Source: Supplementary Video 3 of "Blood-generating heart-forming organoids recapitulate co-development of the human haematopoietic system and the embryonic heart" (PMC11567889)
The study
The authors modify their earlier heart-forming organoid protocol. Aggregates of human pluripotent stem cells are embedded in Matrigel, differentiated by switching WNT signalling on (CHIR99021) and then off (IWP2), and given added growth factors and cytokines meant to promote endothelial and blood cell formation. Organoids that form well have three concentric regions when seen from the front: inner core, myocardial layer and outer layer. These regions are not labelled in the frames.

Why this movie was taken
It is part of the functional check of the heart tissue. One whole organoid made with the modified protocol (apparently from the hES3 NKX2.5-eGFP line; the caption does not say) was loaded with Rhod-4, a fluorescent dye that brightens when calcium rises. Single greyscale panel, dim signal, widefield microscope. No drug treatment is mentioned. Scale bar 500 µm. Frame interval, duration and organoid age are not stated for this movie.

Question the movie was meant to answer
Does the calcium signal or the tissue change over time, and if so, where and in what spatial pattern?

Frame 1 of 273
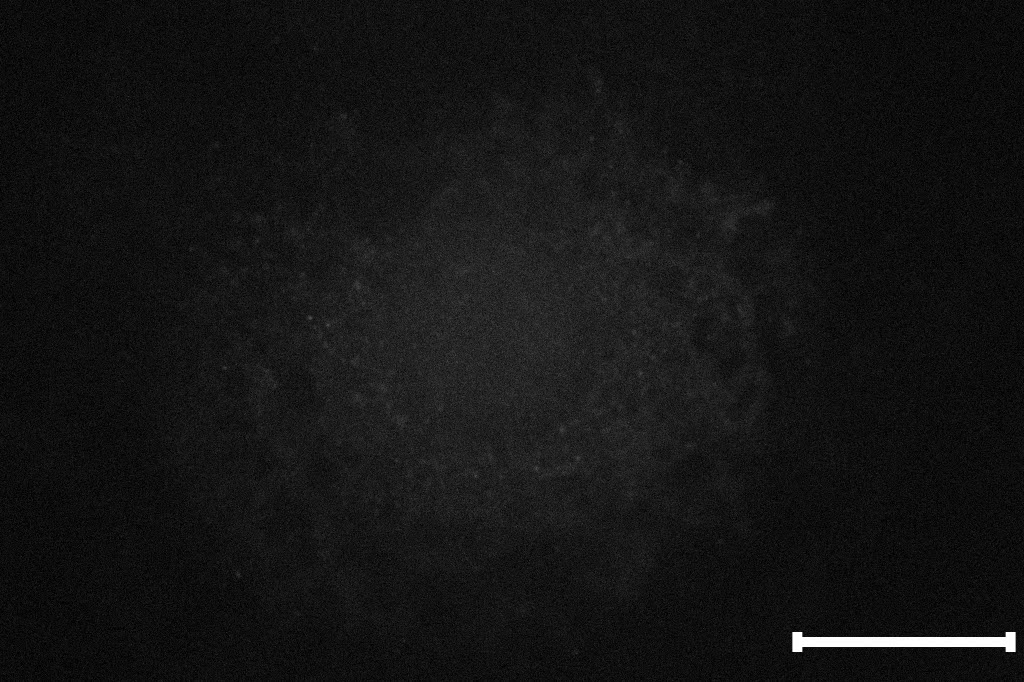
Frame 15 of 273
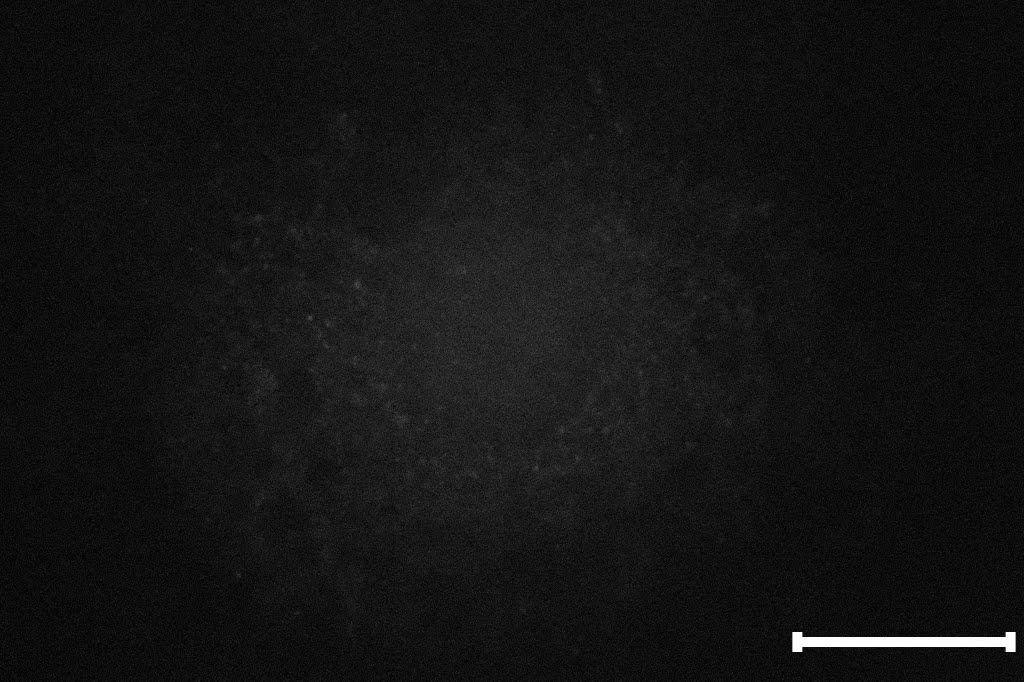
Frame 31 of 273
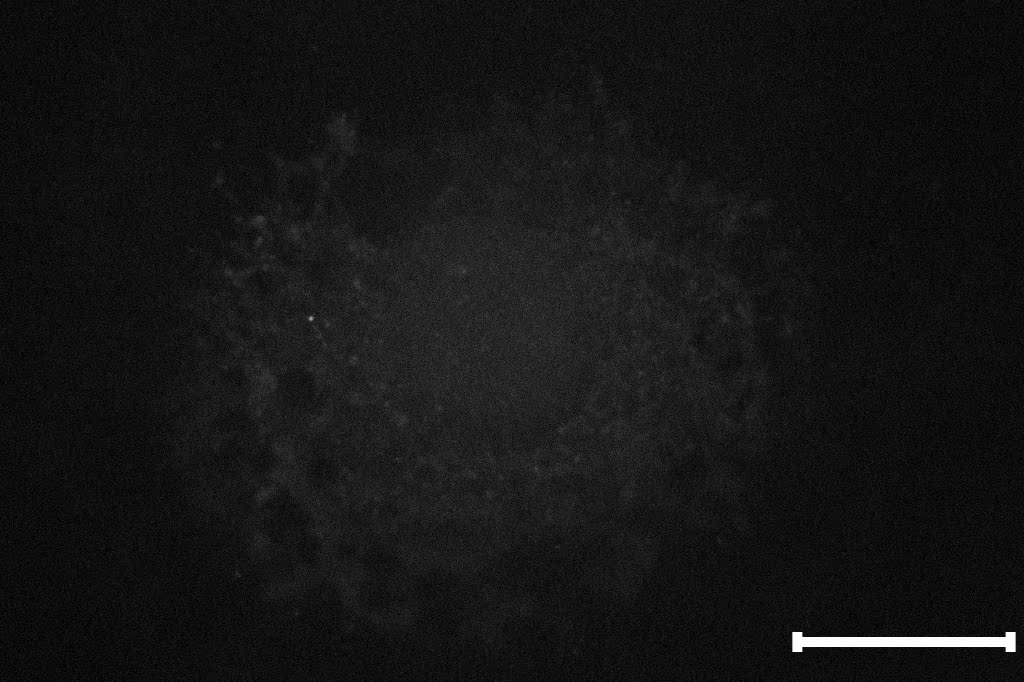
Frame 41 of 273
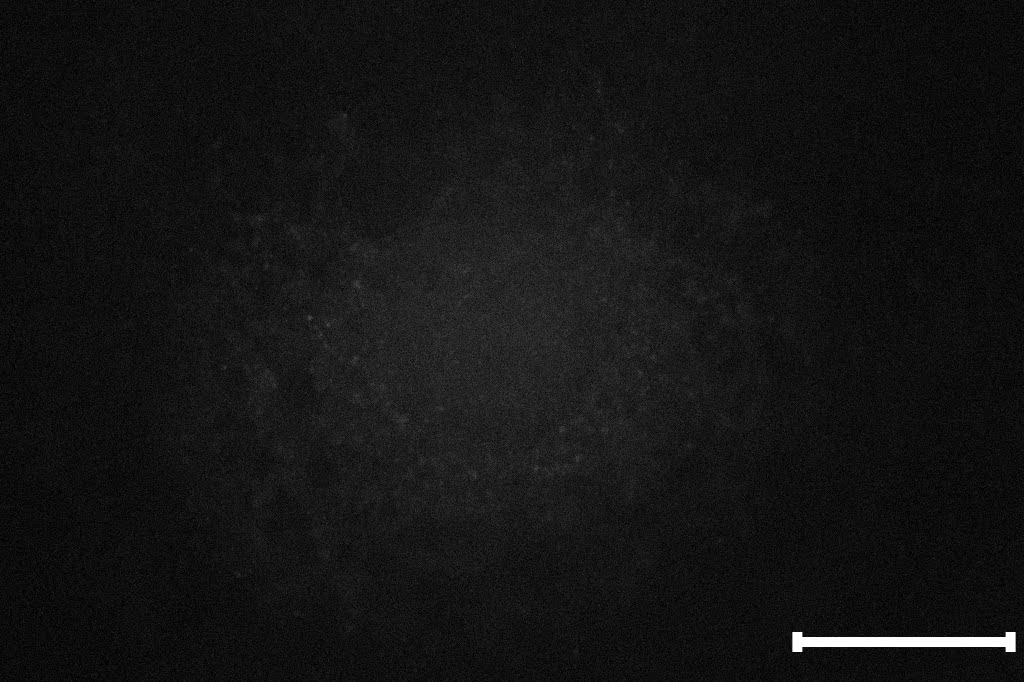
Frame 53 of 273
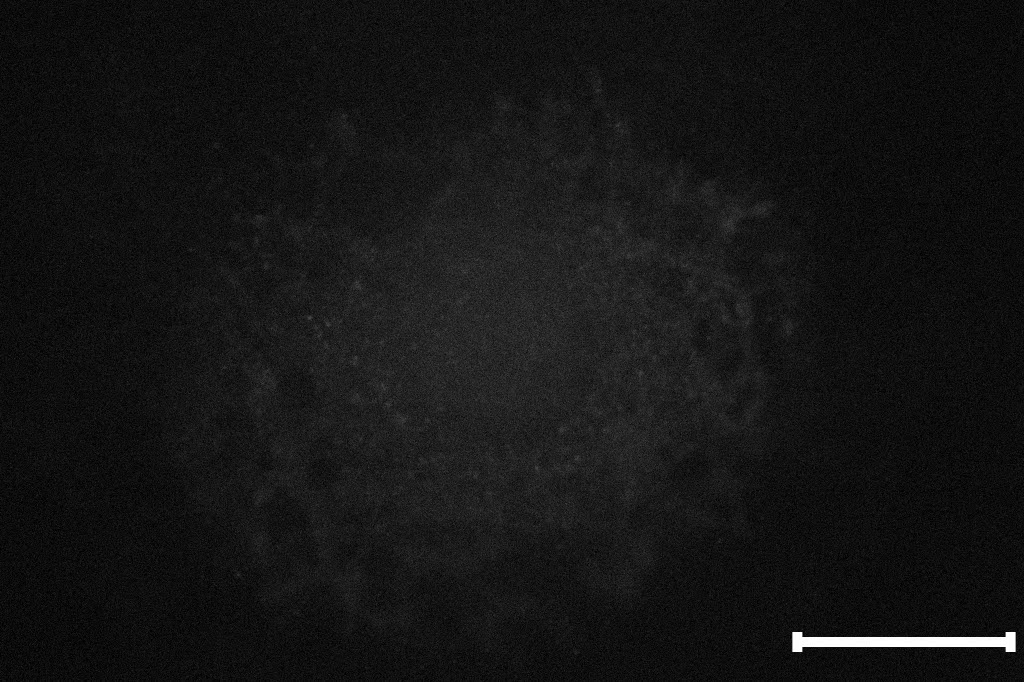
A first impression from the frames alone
The wave leaves the rim in both directions but reaches the far side mainly along one flank, with an abrupt delay beside a large gap. Seen: the rim leads in every beat, and the far walls and projecting clump follow about two frames later. Around frames 217 to 218 the far side fills from one flank toward the clump, while the notes record an activation jump of nearly two frames across a short distance beside the gap on the other flank. Known: excitable tissue around an obstacle with slow or blocked conduction on one limb is the geometry that can support re-entry. Inference: the gap, a natural cavity, blocks or slows one limb, and the two wavefronts meet or end near the clump. No wave was seen to circulate again, probably because transit is short compared with recovery.

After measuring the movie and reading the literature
Heartbeat wave slows beside a gap in organoid
In one ring of lab-grown heart tissue, each beat starts on one side and spreads quickly along the bottom, but the calcium signal advances several times more slowly past a dark gap on the other route, and no beat was seen to circulate.

What cannot be tested comes first. There is one organoid, one dim focal plane, an unknown frame interval, no voltage signal, no stain and no pacing. Why the tissue is slow, and whether it could support re-entry, remain open.

What is seen is consistent. The rim at the upper right leads in 10 of 11 beats, the exception being the beat cut off by the start of the file. Calcium then rises in order down the right wall, along the bottom and up the left side to the clump, which fires about 2.4 frames after the rim. The upper route starts promptly, reaching the top of the ring in about 0.3 frame, yet tissue beyond the dark gap fires with the far side. The first reader was right about the leading rim, the favoured flank and the two-frame delay.

'Abrupt' does not survive closer timing. Ten complete beats, combined on a sub-frame clock, show a graded climb along the gap's inner edge from 0.6 to 2.8 frames, and an intermediate patch on its roof. The inner edge is more than twofold slower than the bottom in 10 of 10 beats, by factors of 2.6 to 5.8.

Scattered light could fake intermediate times, but blended early and late signals should rise over about 1.6 frames or more. At two points the rise takes about one frame, with limits below the matching blends; at a third, blending is not excluded. Slow conduction is therefore favoured, at about 65%, over block or optics.

Where the fronts end is less sure. The latest zone on the inner edge is later than points on either side in most beats, as a collision predicts. But it is later than the left-hand tissue in only 7 or 8 of 10, and one site left of it fires before the left wall in 10 of 10. A second path, perhaps out of plane, may feed that site. I put a meeting of fronts there at about 50%.

The re-entry argument is not supported: the ring fires within three frames, then rests until the next beat 22-30 frames after the last, with zero phase winding. None of three other calcium movies shows the lopsidedness, though Video 2 mapped poorly.

The paper calls this movie 'circular beating', as its predecessor did. Engineered rings already show two-front annihilation and true circulation. What remains new is modest: in this organoid, the circular look comes with a slow limb beside a gap, not with a wave that goes round again.

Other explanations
1. Complete block of the upper limb, far side fed only from below: about 15%. For: clump and left wall fire together (2.59 and 2.60 frames), and the last roof stretch is unresolved. Against: intermediate, sharp upstroke at (396,158) in 10 of 10 beats.
2. Optical blending of early and late out-of-focus light: about 12%. For: dim widefield signal; weak signals at about 1.4 frames within the gap itself; not excluded at (512,222). Against: narrow rises at (495,230) and (396,158).
3. Path folded in depth or conducting tissue out of plane, so normal speed over a longer route appears slow: about 8%; could also explain the early x=380 site. Not testable in one plane.
4. Circulating re-entry in this movie: not supported. Spread under 3 frames against 22-30 frame intervals; phase winding 0. Whether the ring COULD sustain re-entry is untested.

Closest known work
PMC7070090 (opened), nearest on mechanism: hiPSC muscle rings where, without re-entry, a wave leaves one site both ways and annihilates, and with re-entry circulates without long rests. Same: single site, two fronts, rest between beats. Differs: uniform engineered ring, no natural gap or slow limb described in what I read.
PMC8192303 (passages opened), nearest on system: original HFOs, 'circular beating' typical and a wavefront from an initiation point in some. No slow limb or gap in those passages.
PMC7031392 (passages opened): model of circulating waves; notes heterogeneity hinders persistence.
PMC6946709 (passages opened): atrial ring tissues re-enter spontaneously, ventricular ones seldom.
PMC11838751 (abstract only): 3D activation maps of cardiac organoids.
Left as new: a slow limb beside a natural gap within a 'circular beating' organoid, in one organoid.

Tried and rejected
Re-entry in the main movie: rejected (winding 0, long rests). Circulation in Video 4: motion phase winds once by radial motion and by divergence, period 2.99 frames, but sector mean intensity gave winding 0, and the radial test also gave 1.00 in wave-like Video 6, where divergence gave 0; not specific, so not claimed. Rate dependence: delays tend to be longer after short intervals (r -0.22 to -0.72, ten beats), but the lower flank shows it too (-0.66), so it does not single out the gap. Mix against single-delay fits: single delay better at most intermediate points, marginally or not at (450,155) and (460,245). A check returned no output and was rerun smaller.

